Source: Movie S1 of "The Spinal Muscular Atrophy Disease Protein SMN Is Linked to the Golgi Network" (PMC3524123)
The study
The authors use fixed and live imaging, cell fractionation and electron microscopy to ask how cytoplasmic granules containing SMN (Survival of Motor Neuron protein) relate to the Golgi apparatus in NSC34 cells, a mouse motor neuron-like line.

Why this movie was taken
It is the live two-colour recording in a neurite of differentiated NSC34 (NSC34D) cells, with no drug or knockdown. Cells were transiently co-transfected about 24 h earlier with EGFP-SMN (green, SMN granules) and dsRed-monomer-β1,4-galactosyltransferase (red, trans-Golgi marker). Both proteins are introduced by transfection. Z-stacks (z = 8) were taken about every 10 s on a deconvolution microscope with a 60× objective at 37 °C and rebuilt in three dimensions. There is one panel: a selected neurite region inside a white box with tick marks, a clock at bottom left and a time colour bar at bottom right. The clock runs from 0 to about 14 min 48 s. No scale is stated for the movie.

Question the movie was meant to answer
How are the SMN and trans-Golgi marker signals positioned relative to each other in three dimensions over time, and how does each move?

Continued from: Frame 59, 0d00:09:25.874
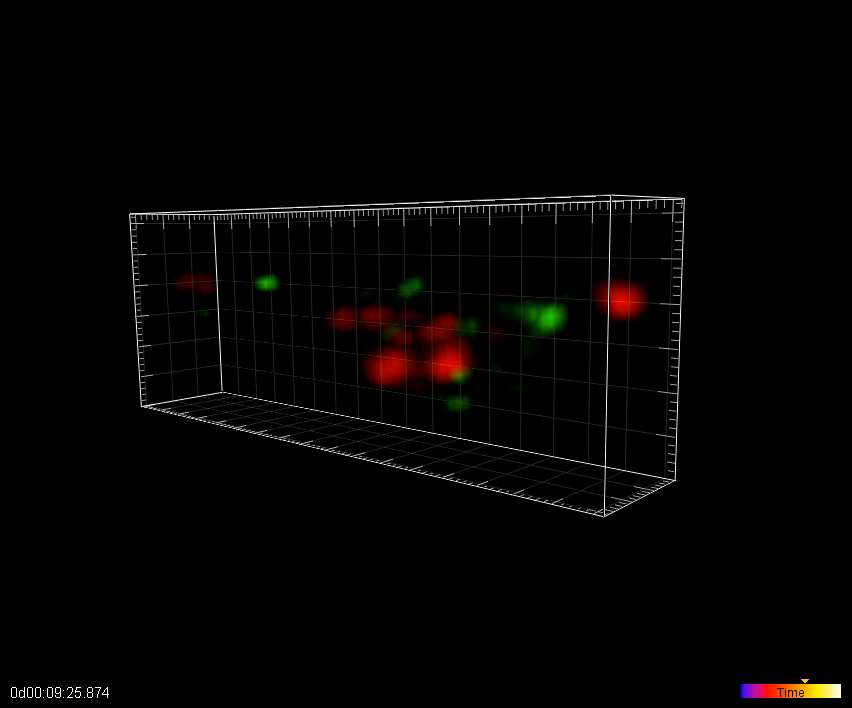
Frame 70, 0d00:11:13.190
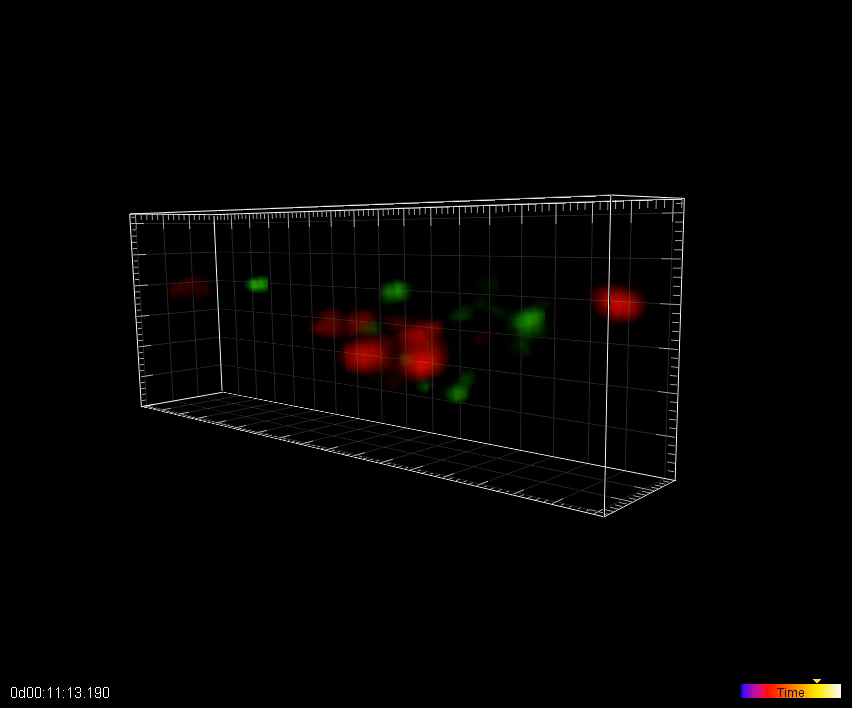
The Golgi membrane draws together while the SMN granules around it mostly let go. The two large bodies keep their spacing and shift along the neurite further than most nearby structures, so drift alone does not explain it. The upper Golgi element closes on the body nearest the large SMN cluster and by 11:13 is pressed against it, with fusion or stacking in depth both possible.

The SMN granule at the upper element's edge slides down over that body by 9:45, then sits clear by 10:04. It returns alongside, dims, and ends as a faint granule nearer the cluster, again fitting weak, reversible contact. The previously released granule swings out until about 10:15, then comes back to roughly its earlier distance by 10:34 and follows the body's shift without re-docking, stretching and rounding up as it goes; this again suggests loose confinement.

The underside SMN dims and is only a small granule just off its body by 11:13, weakening the earlier case for lasting attachment there. New SMN signal on the body's inner side could be a relocated portion or another granule overlapping in depth. Faint SMN also recurs on the chain from 10:34.

The large SMN cluster separates into two lobes, then regroups with a trailing dim extension.

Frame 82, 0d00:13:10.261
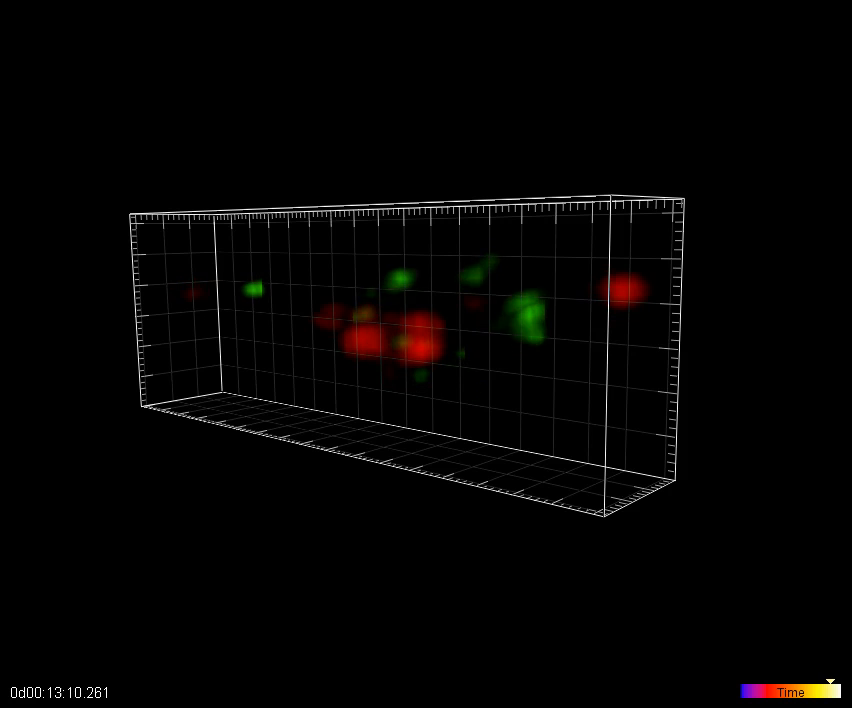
The released SMN granule leaves the Golgi membrane and joins the large Golgi-free SMN cluster, so granules can move between membrane-adjacent and free pools. It touches the body's lower edge at 11:32, is well clear by 11:52, and abuts the cluster by 12:31. By 13:10 its separate outline is nearly gone and the cluster is larger. A brief contact followed by a directed step fits a short motor-driven run. Whether the granule fused with the cluster or only packed against it is unresolved.

The cluster is itself more than one body: a seam divides it into two halves from about 12:02, before the granule arrives, and the granule meets the lower half. The cluster also gives up material: a granule linked to it by a dim bridge at 11:32 separates and pairs with a fainter one.

Other SMN stays at the membrane. The small underside granule keeps its place beside its body, so the earlier doubt about lasting association there was too strong, although most structures drift similarly. SMN signal also persists over the chain and the body's inner side, briefly extending between the two bodies at 11:52.

The upper Golgi element stays against its body, so that contact is sustained.

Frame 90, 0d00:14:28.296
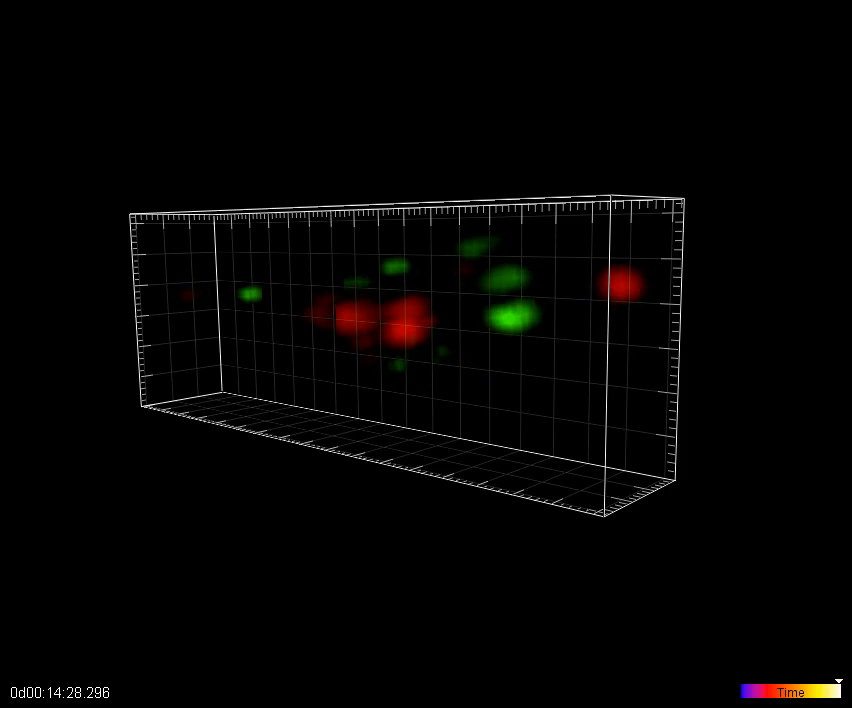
The large Golgi-free SMN cluster parts along its existing seam into two bodies, a bright lower one and a dimmer upper one. The granule that joined it is no longer distinct by 13:20, when the lower half becomes one elongated bright body where the two had met. Because the seam was there before the granule arrived, the split does not show whether that granule fused or only packed closely. The two bodies stand clearly apart by 13:39 and both persist to 14:28 as the bright one rounds up. Compaction or the added granule could explain its brightening, but the cluster's earlier cut edge suggests that more of it also came into the imaged volume.

SMN meanwhile leaves the Golgi outlines. The signal over the chain is gone by 13:39 and that on the body's inner side by 13:59, while a faint granule becomes clearer just off the chain: possibly released SMN, or one separated by a change in depth. The small underside granule follows its shifting body at a small gap, still compatible with a loose tether, though several free granules shift similarly.

The upper Golgi element remains against its body. Overall, SMN contact with Golgi membrane here looks recurrent and mostly reversible, with no lasting merger of the two signals.

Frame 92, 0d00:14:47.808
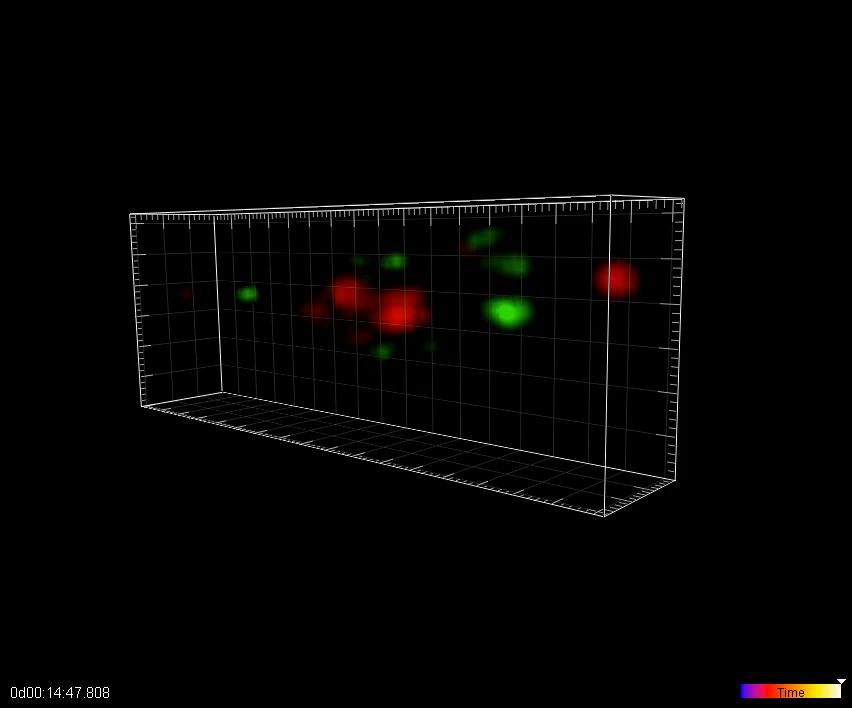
The Golgi bodies shift together across the neurite, and nearby SMN follows. The neighbouring body steps away from its outer chain element in two stages, the larger before 14:38, and the faint SMN granule beside it matches both. The main body moves the same way, about two-thirds as far, and its underside granule follows it across a gap. The distant free granule and the bright SMN body hardly move, so drift of the whole sample does not explain this; a loose tether, a shared cytoskeletal track or local flexing of the neurite could. The earlier suggestion that the faint granule had been released now looks less secure, although a visible gap remains. The outer chain element stays behind, perhaps as the link between them thins.

Among the Golgi-free SMN, the dimmer of the two bodies moves away from the bright one, so the two remain separate, while the bright one rounds up. The dim body and the SMN granule beyond it shift in the same direction as the Golgi bodies, with only a slight step along the neurite, and a faint Golgi-marker element moves further and comes to abut that outer granule. This could be shared transport or chance proximity. The recording ends with SMN and Golgi marker mostly adjacent or apart, not merged.

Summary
In this neurite, trans-Golgi membrane and SMN granules behave as neighbouring systems that touch and part. At 0:00 the galactosyltransferase marker shows a chain of Golgi elements with two intense bodies. SMN granules adjoin or overlap one body, while brighter granules lie free. Through 3:35 some SMN stays beside its Golgi body as the membrane compacts, the two bodies closing their spacing by about a third. Other granules approach and leave: one returns by 4:43, overlaps the body from about 5:12 to 5:31, abuts it at 5:41 and lies well clear by 6:01. A further apparent contact near 8:46 lasts about 10 s. One granule leaves the Golgi and reaches the large free SMN cluster by 12:31, so the two pools probably exchange. That cluster repeatedly regroups, shows a seam from about 12:02 and stands as two bodies by 13:39. A Golgi element appears at the far end from about 2:36, shifts toward the chain together with the SMN cluster, then stops by 4:33. Weak surface binding, short motor-driven runs and confinement could produce this pattern. Neither binding nor motors are shown directly.

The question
Partly answered. SMN and trans-Golgi signals are mostly separate or adjacent: by simple thresholds, usually a tenth or less of the SMN area overlaps the marker in projection, with a peak near a quarter around 6:50, and they end largely unmerged (14:48). Most structures share a slow, partly reversing drift along the neurite. Beyond it, the Golgi bodies mainly shift and reshape as a group, while some SMN granules make independent steps, dock and leave (4:43–6:01, 11:32–12:31). Others keep company with one body for minutes, and the distant free granule moves little beyond drift, so SMN mobility varies. Several signals end in flat cut edges at the limit of the imaged depth, so some appearances and disappearances may be depth changes. With 10 s sampling and uncertain granule identity, physical attachment is not proven, and overexpression may alter granule number or contacts.

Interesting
1. SMN may have two kinds of Golgi contact: brief docking (10–30 s) and minutes-long residence, as at the underside of one body. Different tethers, perhaps including α-COP, could explain this. Moderate confidence in the pattern, low in the mechanism. Motor transport is also debated: moving SMN granules are reported in cultured neurons, but fluorescence correlation in zebrafish motor axons found no active transport [PMC8385639]. Test with faster imaging of endogenously tagged SMN, tracking dwell times after mutating the α-COP-binding site.

2. The large SMN cluster gathers and splits (4:43, 9:26, 13:39), and its seam survives the arrival of another granule, though that granule's own outline disappears into one half. It may be packed granules rather than one freely coalescing droplet. Moderate confidence, since depth overlap could mimic both events. Test with super-resolution imaging, photoconversion of one granule and FRAP.

3. Golgi compaction comes in two steps: the two intense bodies approach within the first 3.5 min and then hold their spacing, and the upper element closes on one body between 9:26 and 11:13. The far-end element is less clearly a carrier, as the SMN cluster beside it shifts equally. In hippocampal dendrites, stable Golgi outposts and mobile trans-Golgi elements are both described [PMC8209480]. Fairly confident of the compaction, less of its cause; overall marker signal falls to about a third, so bleaching or depth changes may hide thin links. Test with a second Golgi marker, microtubule labelling, and dynein or kinesin inhibition.

